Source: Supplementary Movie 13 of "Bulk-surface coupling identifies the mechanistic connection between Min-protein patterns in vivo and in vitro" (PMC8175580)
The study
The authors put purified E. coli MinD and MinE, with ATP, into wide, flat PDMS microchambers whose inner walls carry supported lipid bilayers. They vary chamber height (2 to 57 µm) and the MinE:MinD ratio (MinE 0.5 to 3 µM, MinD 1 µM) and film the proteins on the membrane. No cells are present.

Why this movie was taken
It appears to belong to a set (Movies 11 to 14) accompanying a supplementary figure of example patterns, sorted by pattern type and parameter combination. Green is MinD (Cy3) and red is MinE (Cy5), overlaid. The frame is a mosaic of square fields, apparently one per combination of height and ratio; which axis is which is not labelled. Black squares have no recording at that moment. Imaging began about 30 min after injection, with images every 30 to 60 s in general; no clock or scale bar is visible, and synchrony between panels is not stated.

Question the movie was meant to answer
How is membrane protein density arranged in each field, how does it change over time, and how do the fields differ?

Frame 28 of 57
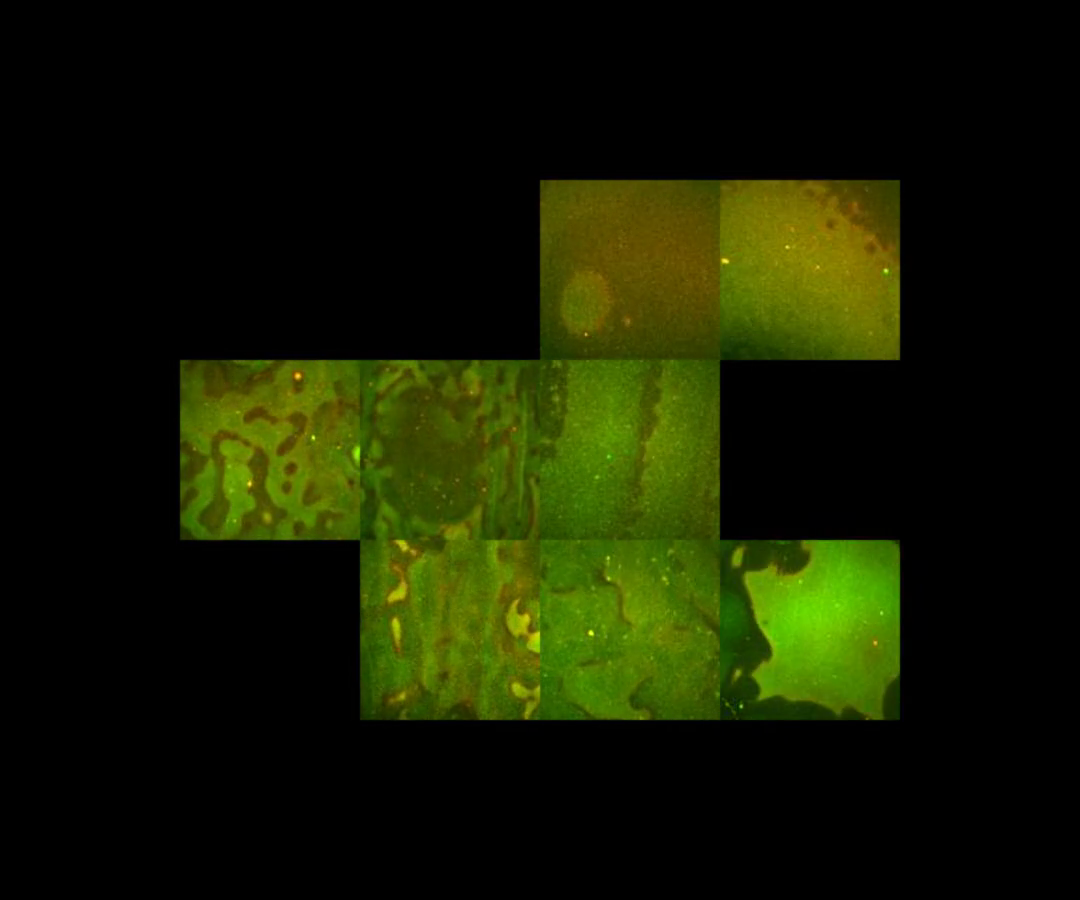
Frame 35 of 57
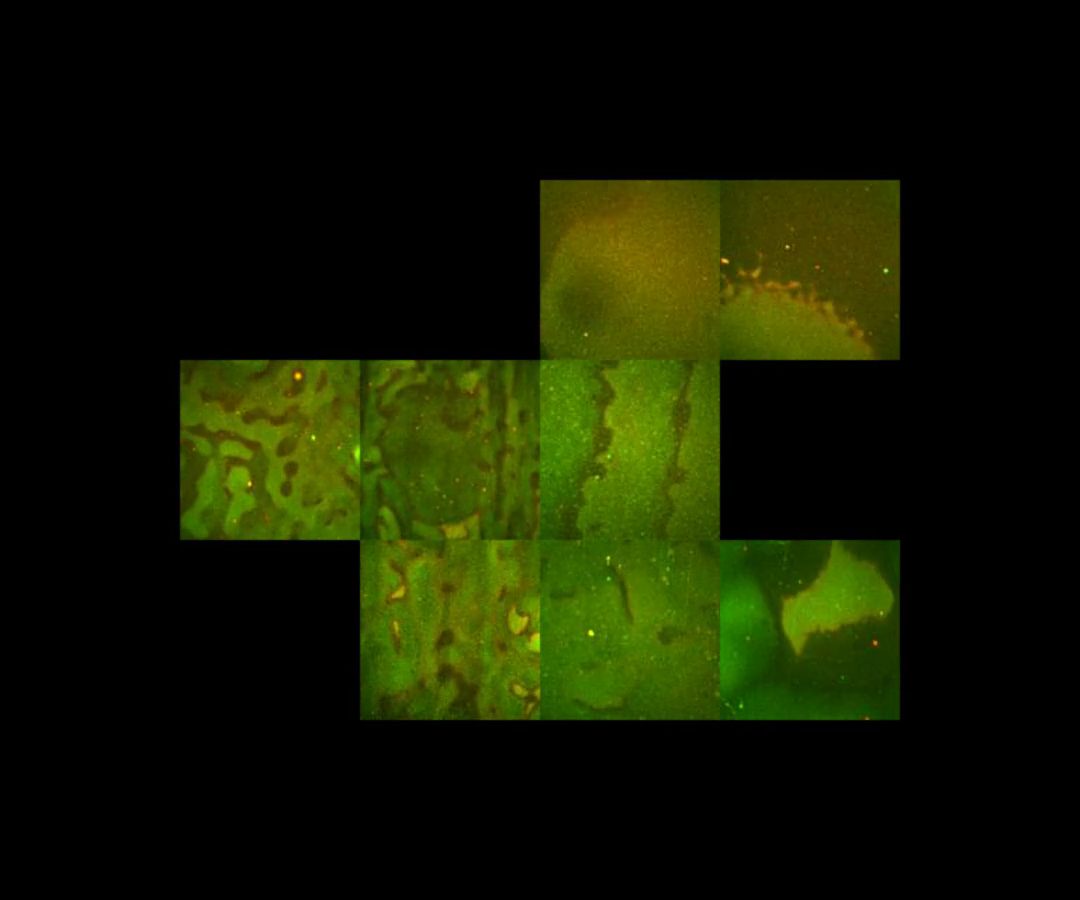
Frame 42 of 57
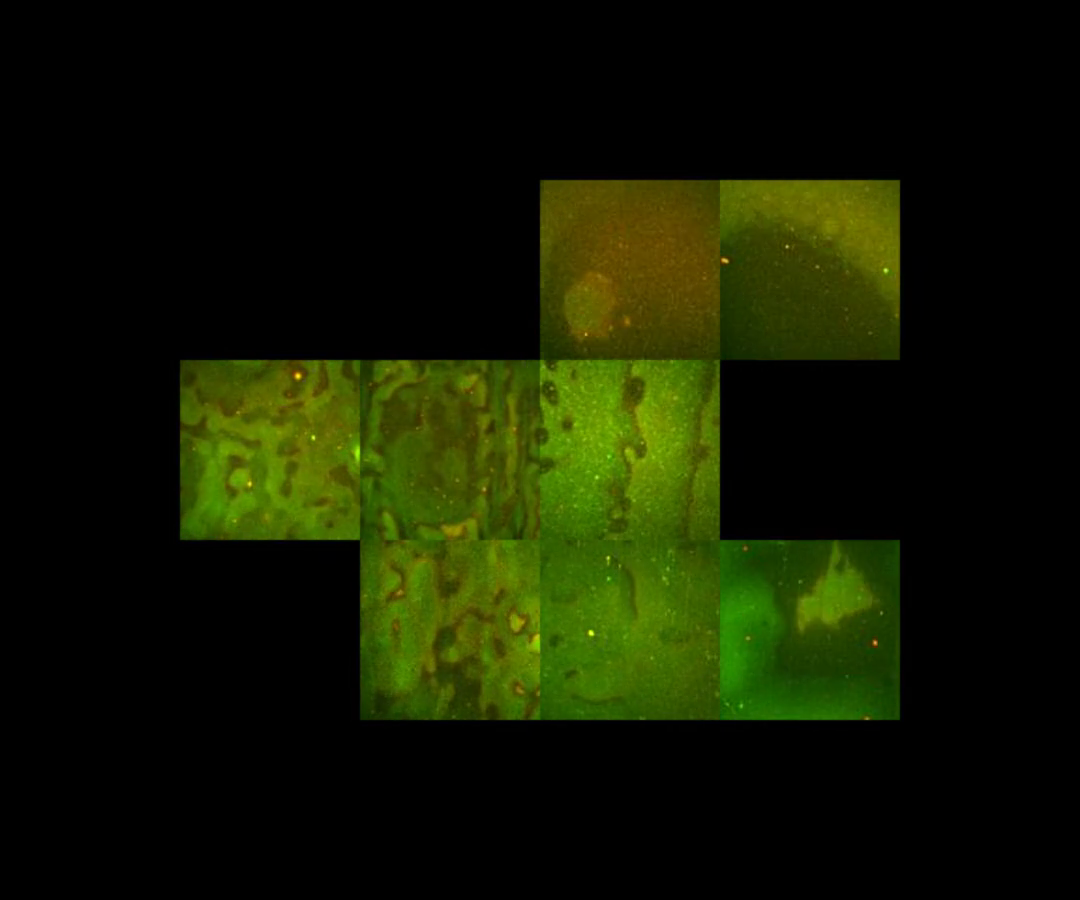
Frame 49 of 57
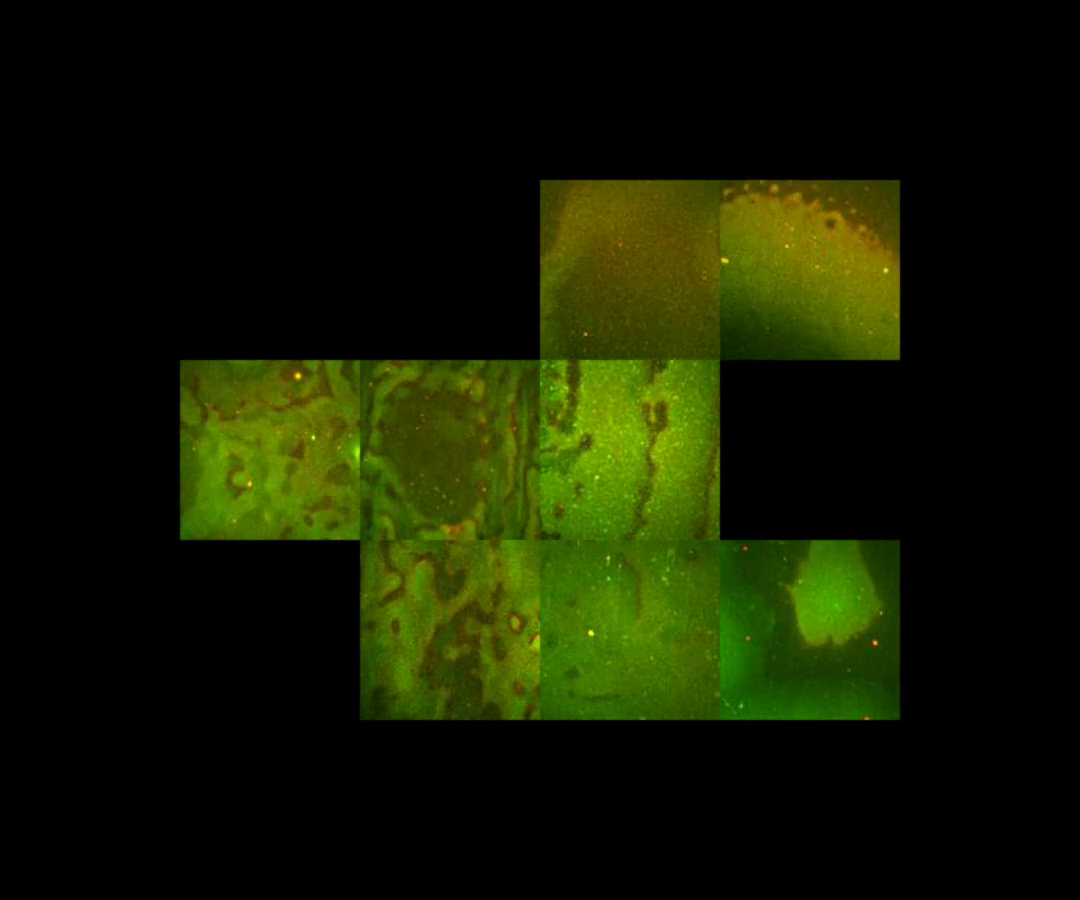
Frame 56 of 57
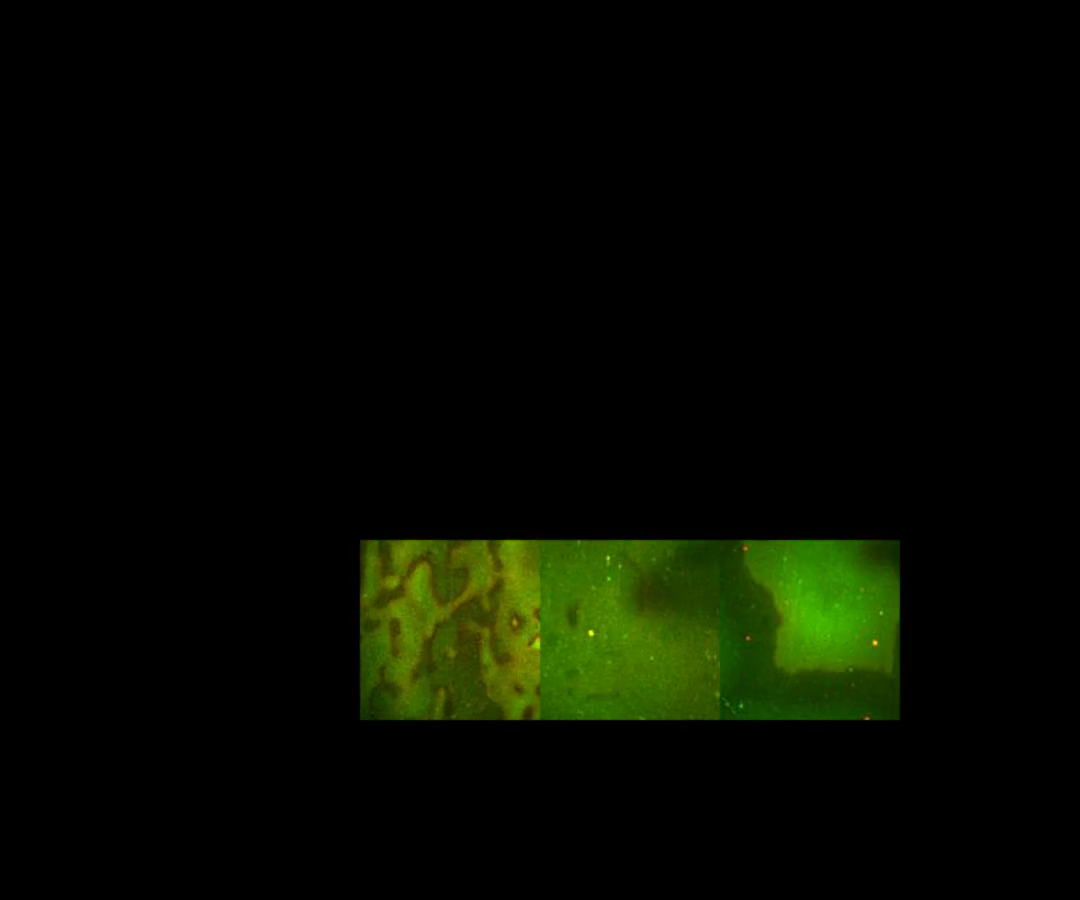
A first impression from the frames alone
The oscillation becomes straight-edged and aligned with the imaged square. Seen: early MinD lobes are rounded and irregular. From about frame 37, MinD loads as an L along two adjoining sides with a nearly straight inner boundary, and the late dense domain has a near right-angled corner (frames 45, 48, 51, 56). Release also nibbles the opposite side at frame 48. A free reaction-diffusion pattern has no reason to follow the image axes. Inference: repeated illumination may slow the Min cycle inside the exposed area, so phase enters from less exposed membrane; a chamber wall or straight bilayer edge could do the same. If light is responsible, the slowing and the spatial memory are partly caused by imaging.

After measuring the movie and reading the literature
A protein oscillation catches on a straight line
In one thin chamber of purified Min proteins, a growing timing delay turns rounded patches into an L shape whose left side stopped at the same straight, slightly tilted line in three late cycles, more likely because of a mark on the membrane or chamber surface than because of the camera's lit square.

The tests that would separate light from surface cannot be run on these files: there is no lipid channel, dark neighbouring field, light-dose series or rotated camera. Everything below concerns one field.

MinD and MinE in a 25 µm chamber at E:D 0.75 first load and leave the membrane in merging rounded patches. Later, loading starts at the left and bottom and reaches the upper right last, making an L. It recurs in 3 of 3 late cycles and in both proteins, without measurable drift.

The two sides differ. The left side returns to one line: column 71-72 in 17 of 18 profiles, with 13-17 of 17 rows on it for MinD but only 9-13 for MinE. The cycle before, frames 31-32, did not stop there. Protein is 1.5-1.7 times denser left of the line during loading and about half as dense during release, so it divides timing, not brightness. The lower side is a moving front that becomes smoother, unevenly. The left line tilts 6-8 degrees in MinD, with zero tilt excluded in 2 of 3 cycles. "Aligned with the imaged square" is wrong in detail.

Behind this, the period rises from 4.65 to 8.2 frames and the centre's lag from 0.8 to 3.0 frames. The cause is untested. Light remains possible: lag correlates 0.70 with brightness, and a few other panels are organised around mid-field. But the lag core is off the brightness peak, MinE fading is no stronger centrally, and 0 of 4 other oscillating panels showed a comparable central lag, two with poor maps.

For the line, a surface mark fits better. Before the L formed, faint streaks elsewhere in the field already ran at about the same angle in both channels, and MinD had a weak step on the line that 1% of control lines match. MinE did not confirm that step, late streaks do not share the angle, and a flaw was never imaged. I hold this at about 50%.

The paper plots but does not discuss the drift: its Fig. 3 oscillation example appears to be this field rotated, with late slowing and tilt in the kymograph; Supplementary Fig. 10 gives one period per condition. Guidance of Min waves by edges and grooves is known. What remains is a caution: late frames of this field are not a stationary homogeneous oscillation.

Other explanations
1. Light slows the cycle in the exposed area (about 25% as a cause of the lag, 5% of the sharp line). For: late lag correlates 0.70 with a shared brightness proxy (early 0.48); the period rises while MinE signal falls to about 0.6; a few other panels are organised around mid-field, such as the rounded zone at E:D 1, 8 µm and some segmented-wave panels of Movie 14. Against: any two centre-high maps correlate; the lag core (about column 112, row 50) is off the brightness peak (93-98, 74-83); MinE loss is not greater in the centre (remaining 0.65 against 0.57-0.63 in corners) and displayed MinD even holds up better there (1.02 against 0.84-0.89), though the display is normalised; other oscillating panels gave correlations -0.12 to 0.22; the line is well inside the exposed square.
2. Edge of an earlier exposed or bleached rectangle (about 10%). For: sharp straight side; a FRAPPA unit was fitted. Against: contrast reverses within a cycle; the line is tilted; no such exposure is reported.
3. Pattern on the opposite membrane, or a flaw there, imprinting its edge through the fluid (about 5%): the paper shows top-bottom coupling near 26 µm; only one membrane is shown here.
4. Chance meeting line of phase domains (about 8%): fits the moving lower front and frames 31-32, less well three returns to one line.
5. Chamber wall in view, or mosaic/compression artefact (about 2%): protein loads on both sides, and the edge varies with the cycle in both channels.
Cause of the overall slowing (ATP loss, MinE loss, light): cannot tell.

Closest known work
Nearest opened: PMC6117030 (passages), simulations which also cite Schweizer 2012 and Zieske 2014: straight membrane edges, L-shaped patches and grooves guide Min waves. Same: surface features shape Min fronts. Differs: designed features and travelling waves. Left as new: only a probable incidental line holding a phase front in a large-scale oscillation, in one field. Schweizer 2012 and Zieske 2014 were not opened.
PMC5217063 (keyword passages): Min patterns in lithographic chambers; no passage on light effects or scratches found.
PMC8175580: the source paper.
Searches for light or bleaching effects on reconstituted Min patterns found no match (titles and abstracts only).

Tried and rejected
Drift and duplicate frames. Fixed brightness step as main cause: contrast reverses, although a cycle-averaged step of 8-11% appears in frames 43-56. Centre-concentrated MinE bleaching: not seen. Central lag shared by other oscillating panels: not seen, two maps poor. First streak test included the line itself, so it was repeated without it. Sigmoid edge widths of 12-17 px used a contaminated line fit and are dropped. Local peak counts were 9 at the centre and 9-10 at the margin; the record is too short to show different cycle numbers.

